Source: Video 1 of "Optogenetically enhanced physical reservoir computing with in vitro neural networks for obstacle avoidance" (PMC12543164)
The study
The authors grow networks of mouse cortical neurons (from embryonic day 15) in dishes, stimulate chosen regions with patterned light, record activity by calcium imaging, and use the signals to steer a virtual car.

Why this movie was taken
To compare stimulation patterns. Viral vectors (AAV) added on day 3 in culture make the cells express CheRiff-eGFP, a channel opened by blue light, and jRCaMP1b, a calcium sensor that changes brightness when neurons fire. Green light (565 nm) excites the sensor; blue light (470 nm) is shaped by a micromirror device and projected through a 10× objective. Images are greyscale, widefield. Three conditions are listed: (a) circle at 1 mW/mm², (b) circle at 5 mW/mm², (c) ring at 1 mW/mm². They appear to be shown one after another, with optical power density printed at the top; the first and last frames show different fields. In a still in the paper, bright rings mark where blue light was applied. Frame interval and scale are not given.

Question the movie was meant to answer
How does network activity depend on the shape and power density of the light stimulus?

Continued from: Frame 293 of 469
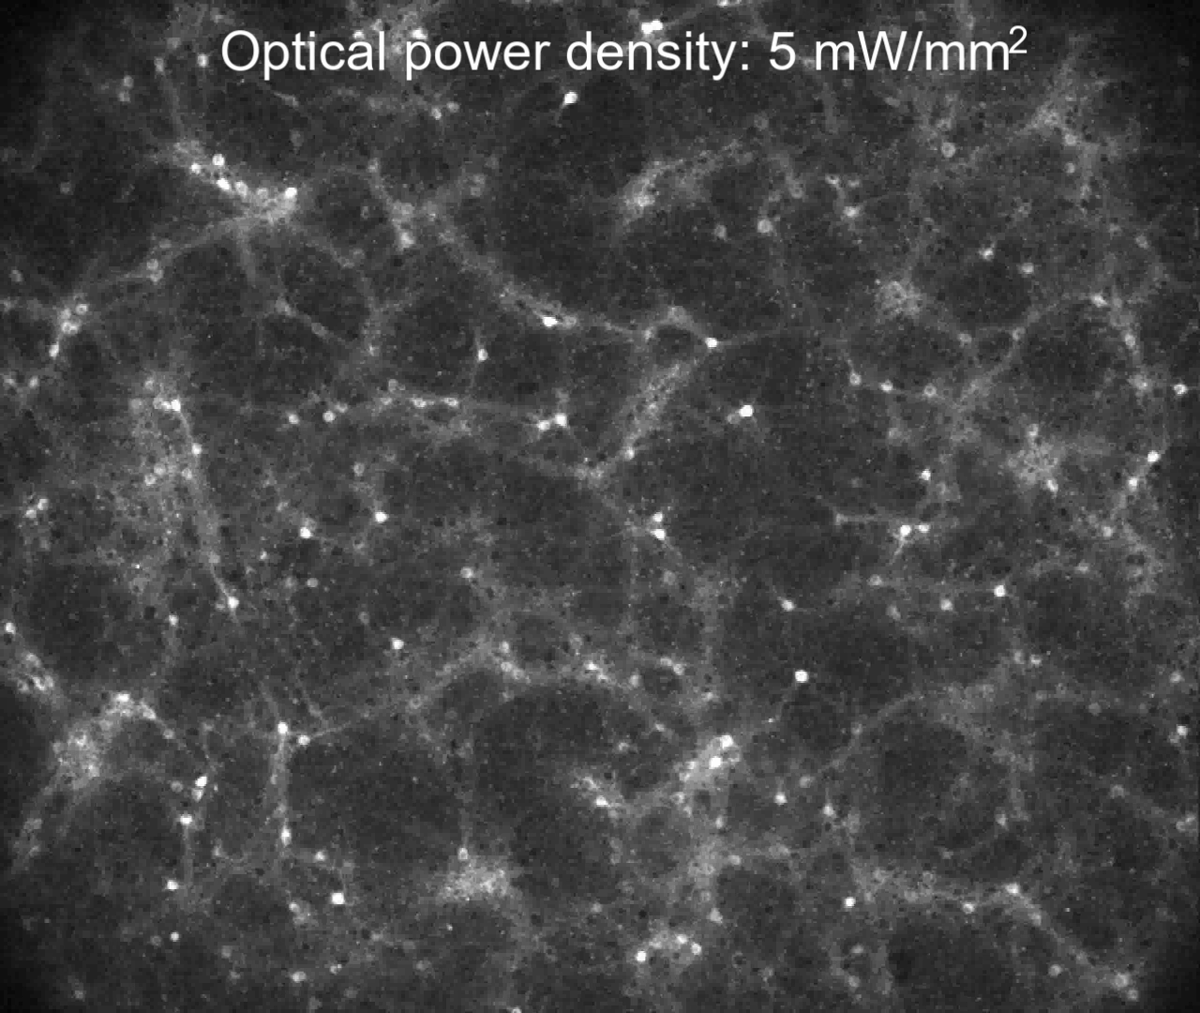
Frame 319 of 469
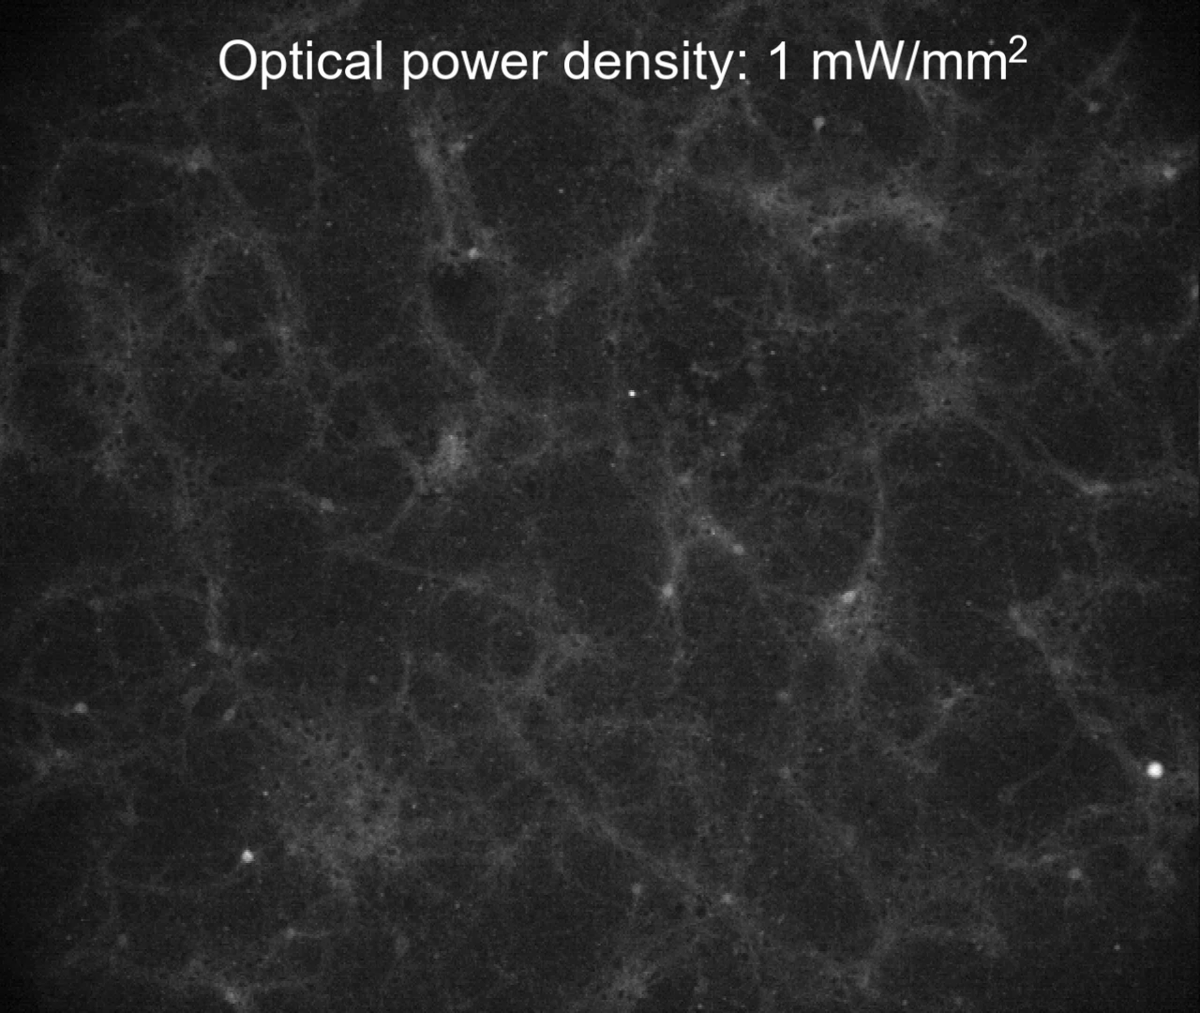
The experiment now moves to ring stimulation at 1 mW/mm² in a different network, which appears to be at rest. None of the earlier bundles or soma clusters can be matched here, so the much dimmer jRCaMP1b signal is not the earlier response decaying; that recording ended with many somata still bright, and their recovery was not seen.

In this network, faint neurite strands link loose clumps, and only a few somata stand out. Low resting calcium, weaker sensor expression or sparser cells could each explain this, and one frame cannot separate them. No ring is visible yet, so CheRiff is probably not being driven.

A ring leaves unlit neurons inside it. Axons crossing the lit band could carry spikes both inward and outward, so interior cells may receive converging input. A calcium rise there would suggest synaptic recruitment, though scattered light could mimic it. Because the network differs too, any difference from the circle cannot be credited to shape alone.

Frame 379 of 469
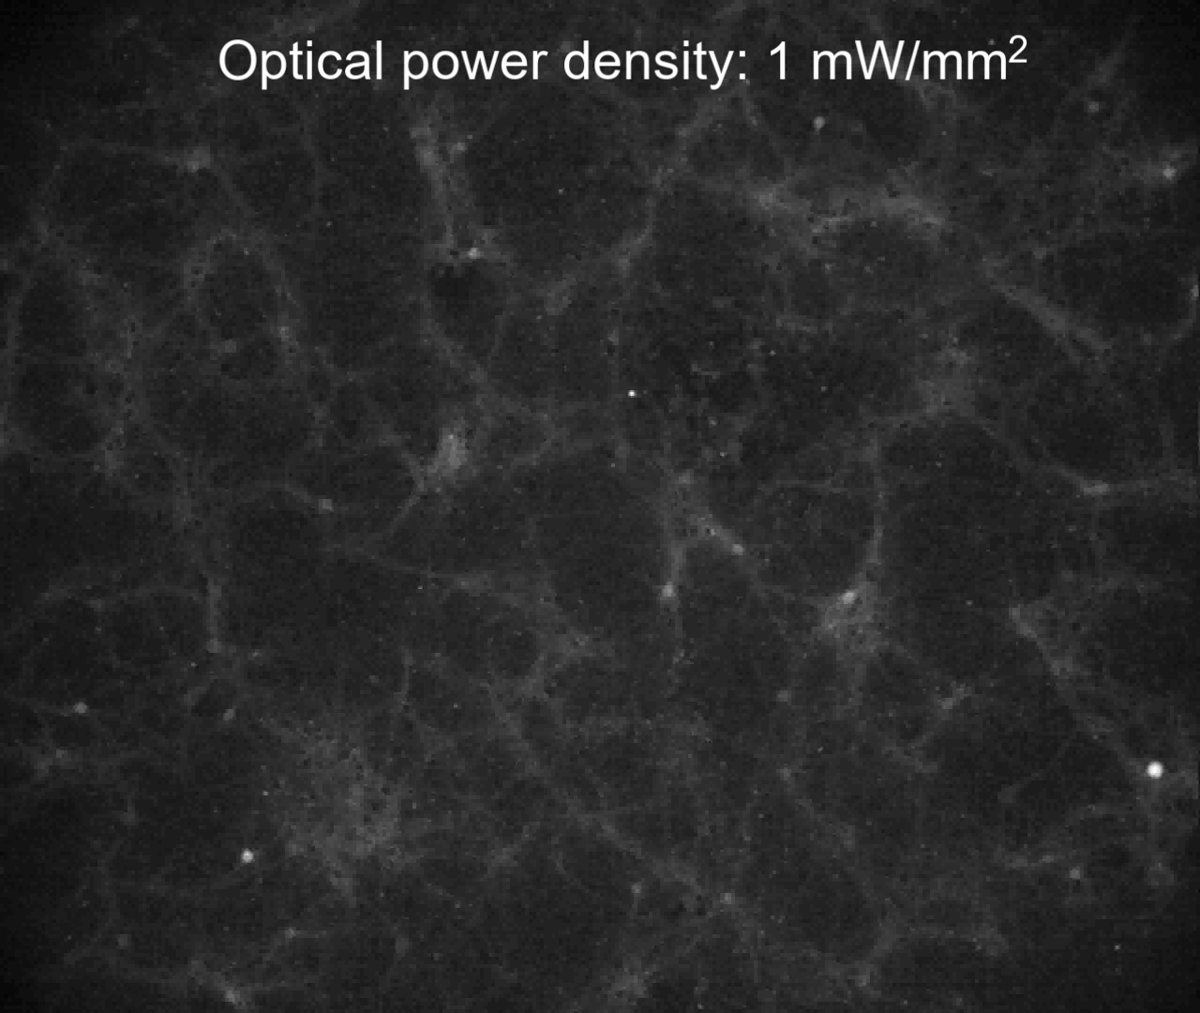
This second network stays at rest: no soma, clump or neurite strand shows a calcium rise and decay, and no ring of blue light is visible, although a brief pulse could have been missed. The few bright somata, including the one where a neurite strand meets a loose clump, hold a steady jRCaMP1b signal. That fits strong sensor expression or chronically high calcium better than separate bursts of firing. Fine neurites look slightly smoother, probably from video compression rather than falling calcium.

The quiet stretch supports the earlier impression of rest and gives a baseline for the ring. A network-wide rise tightly following the light would now be harder to dismiss as ongoing bursting. It does not show that these neurons are excitable: weak synapses, strong inhibition or sparse firing below jRCaMP1b's detection limit would look the same.

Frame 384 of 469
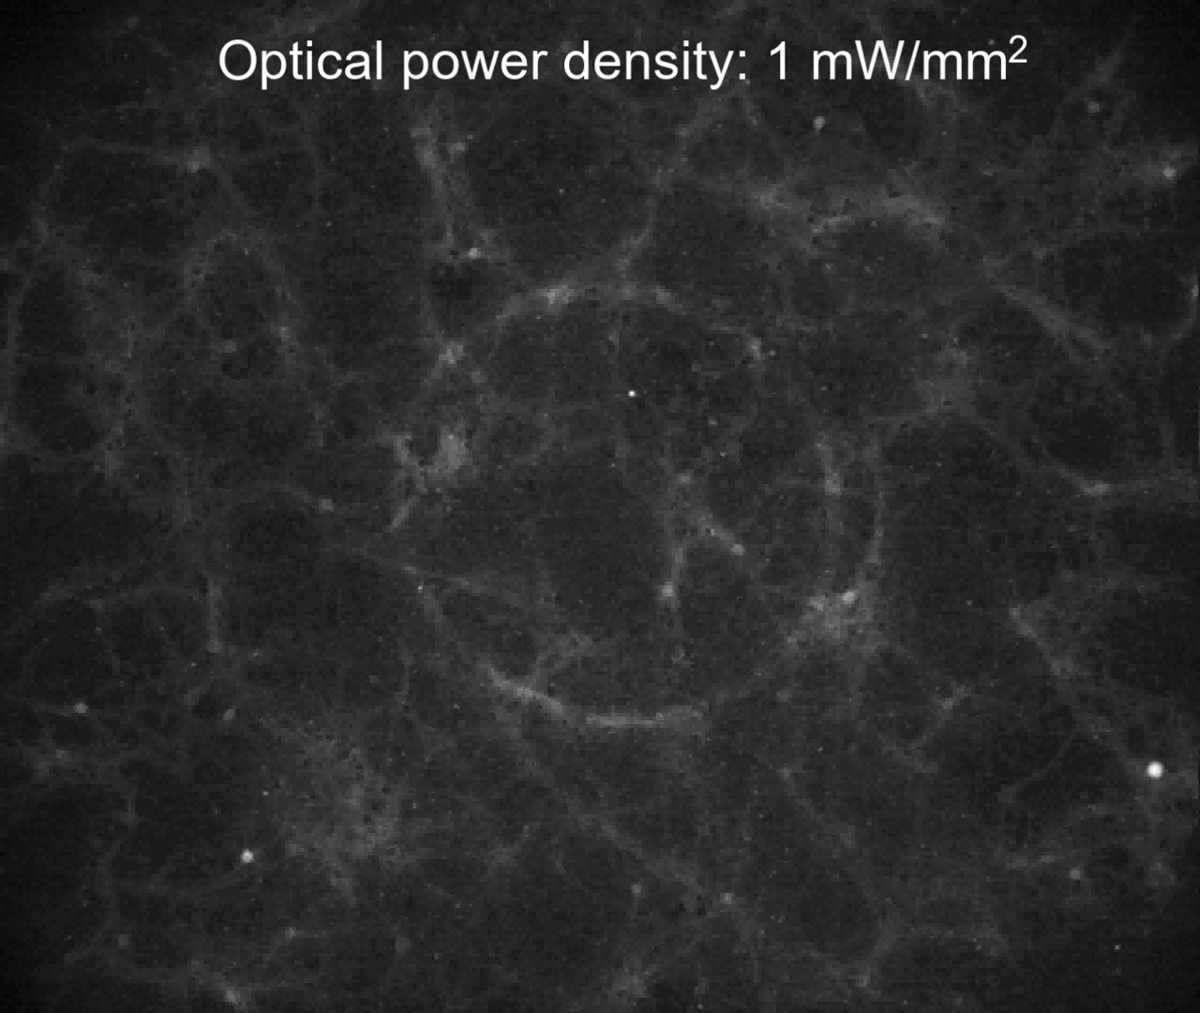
The second network now receives its first visible ring pulse, which opens CheRiff in a thin loop of neurites and somata while the rest shows no calcium response yet. The glow follows the cells: it is strongest along neurite bundles on the lower arc, in knots on the upper arc and at the clump beside the bright soma, and nearly absent across cell-poor stretches. That fits blue-excited CheRiff-eGFP, so it maps drivable membrane, not calcium.

The ring crosses strands from many separate clumps, so it probably depolarises axons of many scattered neurons, each over a short length. Whether spikes start there depends on channel density and the length lit.

Inside, the forked bundle and its somata keep their baseline jRCaMP1b signal, as does the mesh outside. Little haze reaches either region, so scatter looks weaker than with the discs. Early synaptic spread could still be missed, because jRCaMP1b rises slowly and the pulse has only just appeared.

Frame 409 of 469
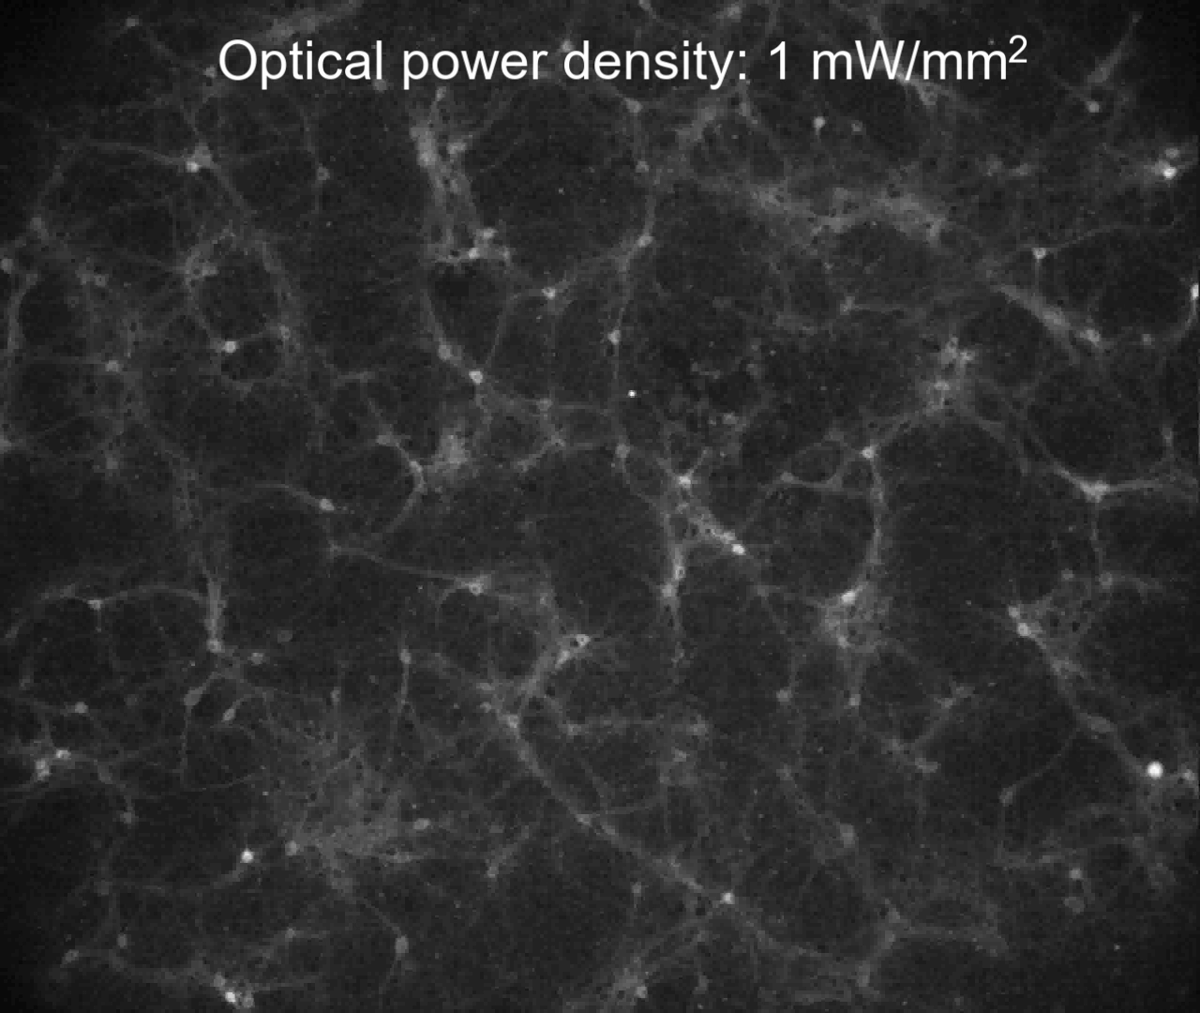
The second network answers the ring pulse with a culture-wide calcium rise. The ring is gone within about two frames; by about five frames after it appeared jRCaMP1b is climbing in the forked bundle inside it, and far outside the rise is under way within a few frames more. Neurites and somata rise together, reaching about half their gain some twelve frames after the ring appeared. Many somata keep climbing and stand out by the current frame. The brightest debris-like spot and cell-poor gaps do not rise appreciably, so this is not an exposure change.

The lit arcs leave no brighter track: the lower arc's glowing stretch is now faint, while unlit interior cells are strong. With so little scatter, recurrent synaptic firing is the likeliest carrier, probably ignited by spikes in many axons crossing the ring. Cells in and near the ring may lead distant ones by a frame or two, but residue of the flash blurs that difference, so spread was nearly as fast as the sampling. The slow climb probably reflects sustained firing plus jRCaMP1b kinetics.

Many previously invisible cells appear, so low resting calcium explains the earlier dimness better than sparse cells. Tight timing after quiet favours light as the trigger. At 1 mW/mm² the disc raised calcium only in a few lit cells, but in another network and with a smaller lit area, so shape remains unproven.

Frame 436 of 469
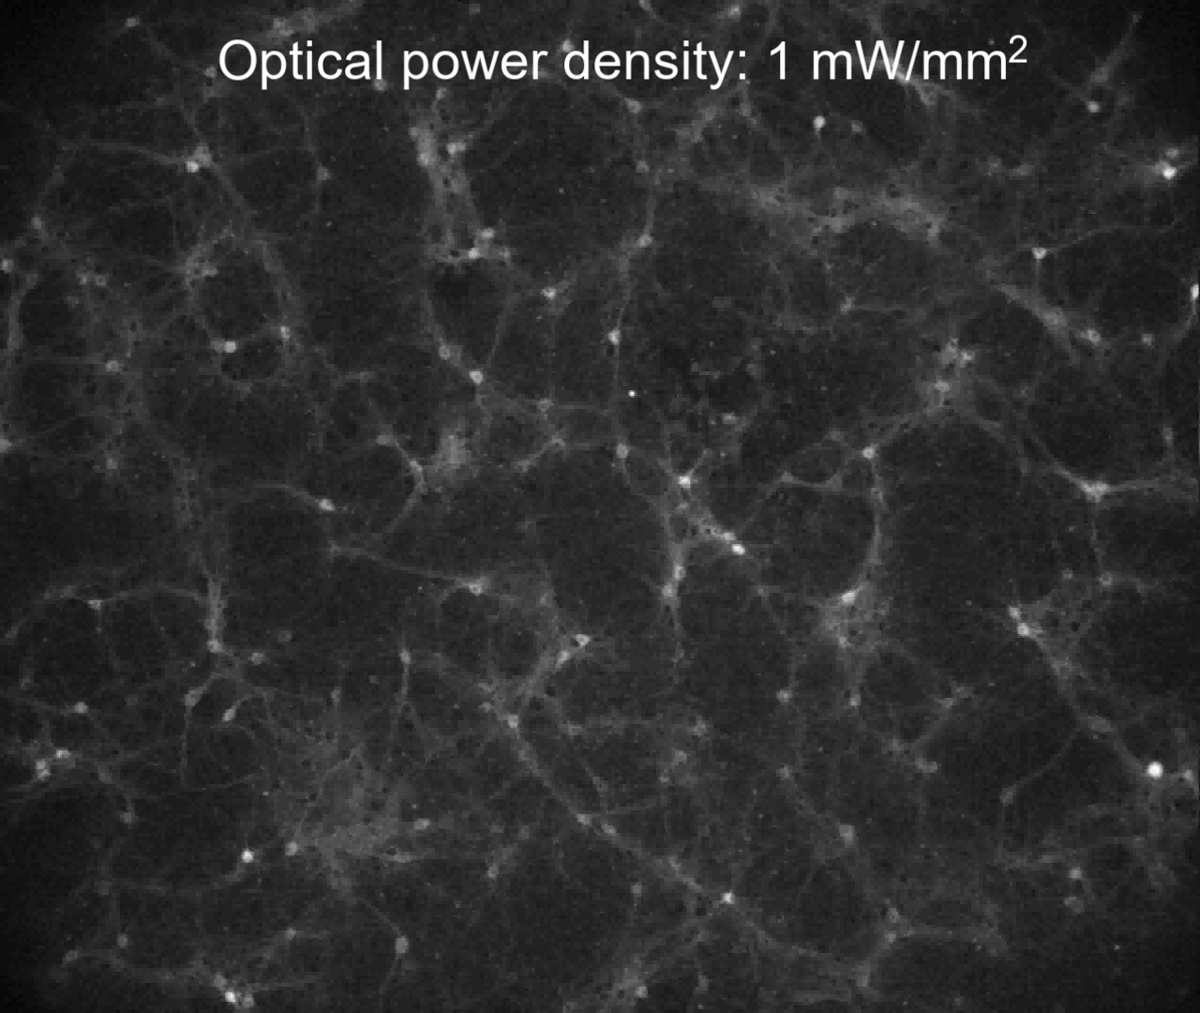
The second network is past its peak: calcium has begun to fall in the neurites while many somata stay loaded. The forked bundle inside the ring, the strands leading from it and the mesh far outside fade slightly and gradually. Several somata hold their jRCaMP1b signal or stand out a little more, including those strung along the thin strands just above the fork. No new burst or ring pulse occurs.

Neurites and somata rose together, but the neurites levelled off sooner and now fall first, as expected where a high surface-to-volume ratio speeds calcium extrusion. The bundles of the first network faded in the same way between its 5 mW/mm² pulses, so faster clearance from thin processes now has support in both networks, although compression may still distort the pace.

Lit and unlit regions decline alike, so the decay probably follows the network's shared burst rather than local CheRiff drive. Firing has probably slowed or stopped, but persistent somatic calcium cannot show when.

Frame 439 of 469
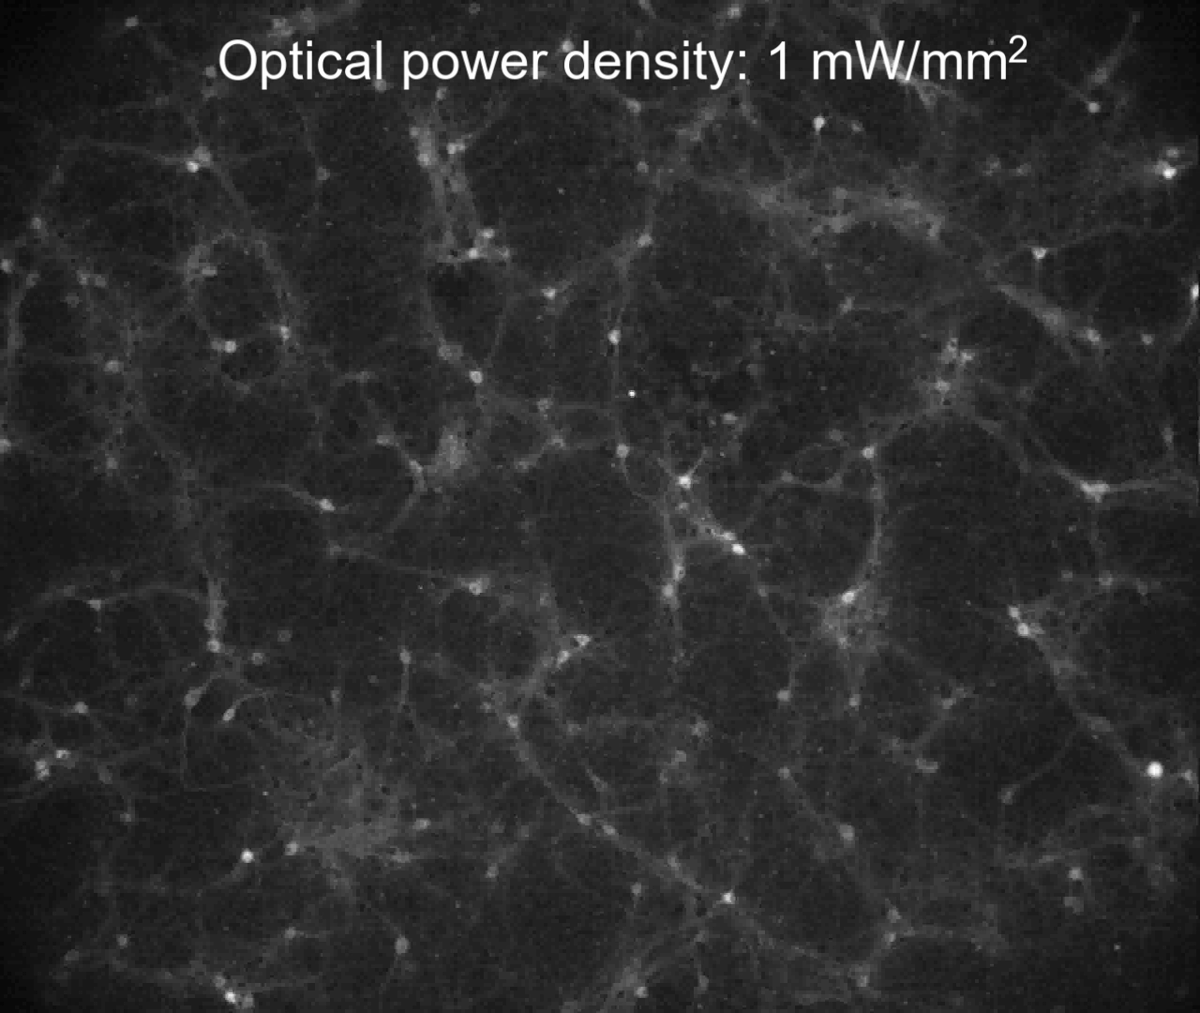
The second network keeps recovering from its burst: the neurites now carry less calcium while the somata stay loaded. The mesh around the forked bundle, the strand network below it and distant bundles are all a little fainter, yet the somata along the fork and the one at the clump to its right keep nearly the same jRCaMP1b signal. No ring is visible and no cell brightens anew, so nothing suggests a second burst.

The drop comes as a small step within three frames, and fine threads, such as the one curving down from a soma toward the fork, sharpen at the same moment. Neurites cannot grow that fast, and slow jRCaMP1b decay should not step, so a video-compression refresh probably exposed a decline already under way. The fall in neurites with somata held still fits faster clearance from thin processes, but its speed cannot be read here, and my earlier "gradual" fade is weaker evidence for timing than I implied.

